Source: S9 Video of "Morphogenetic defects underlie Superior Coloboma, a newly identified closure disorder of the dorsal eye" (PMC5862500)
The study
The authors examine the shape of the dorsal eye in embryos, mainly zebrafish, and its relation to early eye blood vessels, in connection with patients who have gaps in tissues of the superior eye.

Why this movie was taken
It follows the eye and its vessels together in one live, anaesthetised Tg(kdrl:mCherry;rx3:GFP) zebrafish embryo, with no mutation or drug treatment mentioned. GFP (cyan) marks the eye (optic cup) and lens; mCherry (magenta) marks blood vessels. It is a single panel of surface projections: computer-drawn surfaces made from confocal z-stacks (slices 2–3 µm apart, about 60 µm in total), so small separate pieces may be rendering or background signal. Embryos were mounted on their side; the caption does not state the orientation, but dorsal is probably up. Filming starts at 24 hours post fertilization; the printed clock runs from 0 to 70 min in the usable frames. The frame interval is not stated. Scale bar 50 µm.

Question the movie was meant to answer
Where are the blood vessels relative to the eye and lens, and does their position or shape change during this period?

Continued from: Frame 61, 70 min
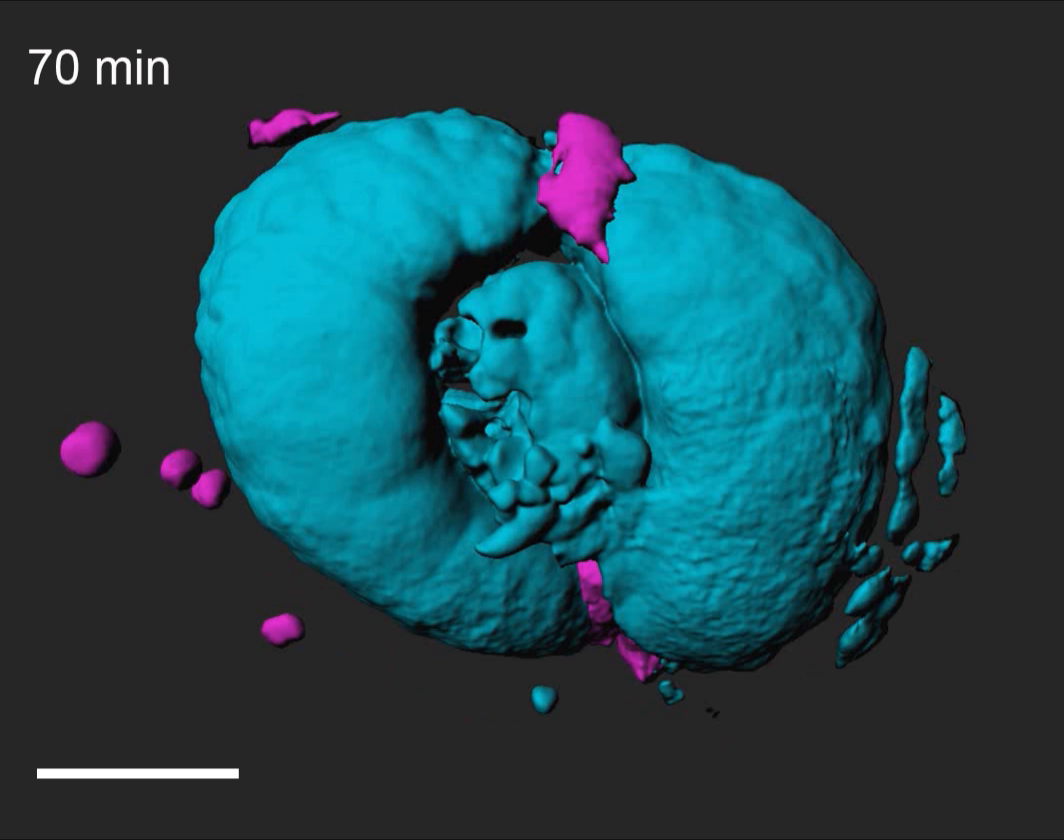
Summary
At 24 hours post fertilization, the optic cup has two retinal lobes around the lens, separated by the ventral choroid fissure and a dorsal groove. Both clefts hold kdrl:mCherry-positive endothelial cells from the start. The ventral strand reaches the lens margin and persists throughout, apart from a gap at 60 min that is probably threshold loss. Near the lens, its visible width rises from about 2–3 µm at 20 min to about 7 µm at 50 min, then falls slightly.

The dorsal cells change most. They form a blunt segment at the groove's outer mouth at 0 min and hold that form at 10 min. They then extend inward about 20 µm by 40 min, fastest between 10 and 30 min. The outer end stays at the dorsal rim, so the vessel lengthens rather than sliding inward whole. This probably reflects sprouting-like protrusion and cell elongation; a sprout from the primordial midbrain channel is known at this site and age (PMC4406013). Advance nearly stops at the lens margin from 40 to 60 min, while side processes resolve into one pointed tip. By 70 min the tip is slightly withdrawn and the body broader. The groove precedes the extension and remains open. The dorsal-rim sheet loses rendered area steadily, and other periocular pieces appear, move and disappear without building a visible network.

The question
The movie answers partly. Position is clear: one vessel occupies the dorsal groove and another lies in the choroid fissure, as the 0 min frame already shows. Change is also clear dorsally: the vessel stops well short of the lens at 0 min, tapers inward at 20 min, reaches the lens margin in projection at 40 min, and reshapes there at 60 and 70 min. The ventral vessel shows no convincing extension, but more of it is visible from 30 min, because its cells fill more of the fissure or because the margins part or tilt.

The surfaces do not resolve depth, lumens, flow or contact with the lens. From 40 min the vessel hides most of the groove and is about twice as wide as the inner groove was at the start, so the groove may have widened beneath it or the cells may overlie its shoulders. Another embryo in this study does show the groove going from narrow to wide over about 70 min, so widening here should not be ruled out. One untreated embryo cannot show whether the groove guides the vessel or what it joins later.

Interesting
1. The dorsal tip slows as it nears the lens margin. In other embryos this vessel reaches the lens edge and then extends toward the nose (PMC5405983), so the tip may be pausing before that turn, though a barrier or a deeper course hidden by the projection is possible. The slowdown is fairly sure; its cause is not. Longer, depth-resolved imaging of a membrane reporter, with and without lens ablation, would test this.

2. The eye outline shortens dorsoventrally by about 7 µm between 0 and 70 min, mostly by 30 min, with little change in width. The lens also comes about 4–5 µm nearer one lobe's dorsal rim. This could be optic cup morphogenesis, but tilting of the embryo or lost signal would look similar. Confidence is low. Tracking labelled retinal nuclei in three dimensions would separate these.

3. Isolated mCherry pieces outside one lobe appear from 30 min and become rounded and more numerous by 60–70 min, with no link to a vessel. They might be migrating angioblasts, or early macrophages carrying mCherry from a shared kdrl-expressing origin; macrophage precursors do enter the head mesenchyme after 22 hours (PMC8651297). Background signal is possible. Confidence is low. Imaging raw stacks every minute with a macrophage reporter such as mpeg1 would identify them.

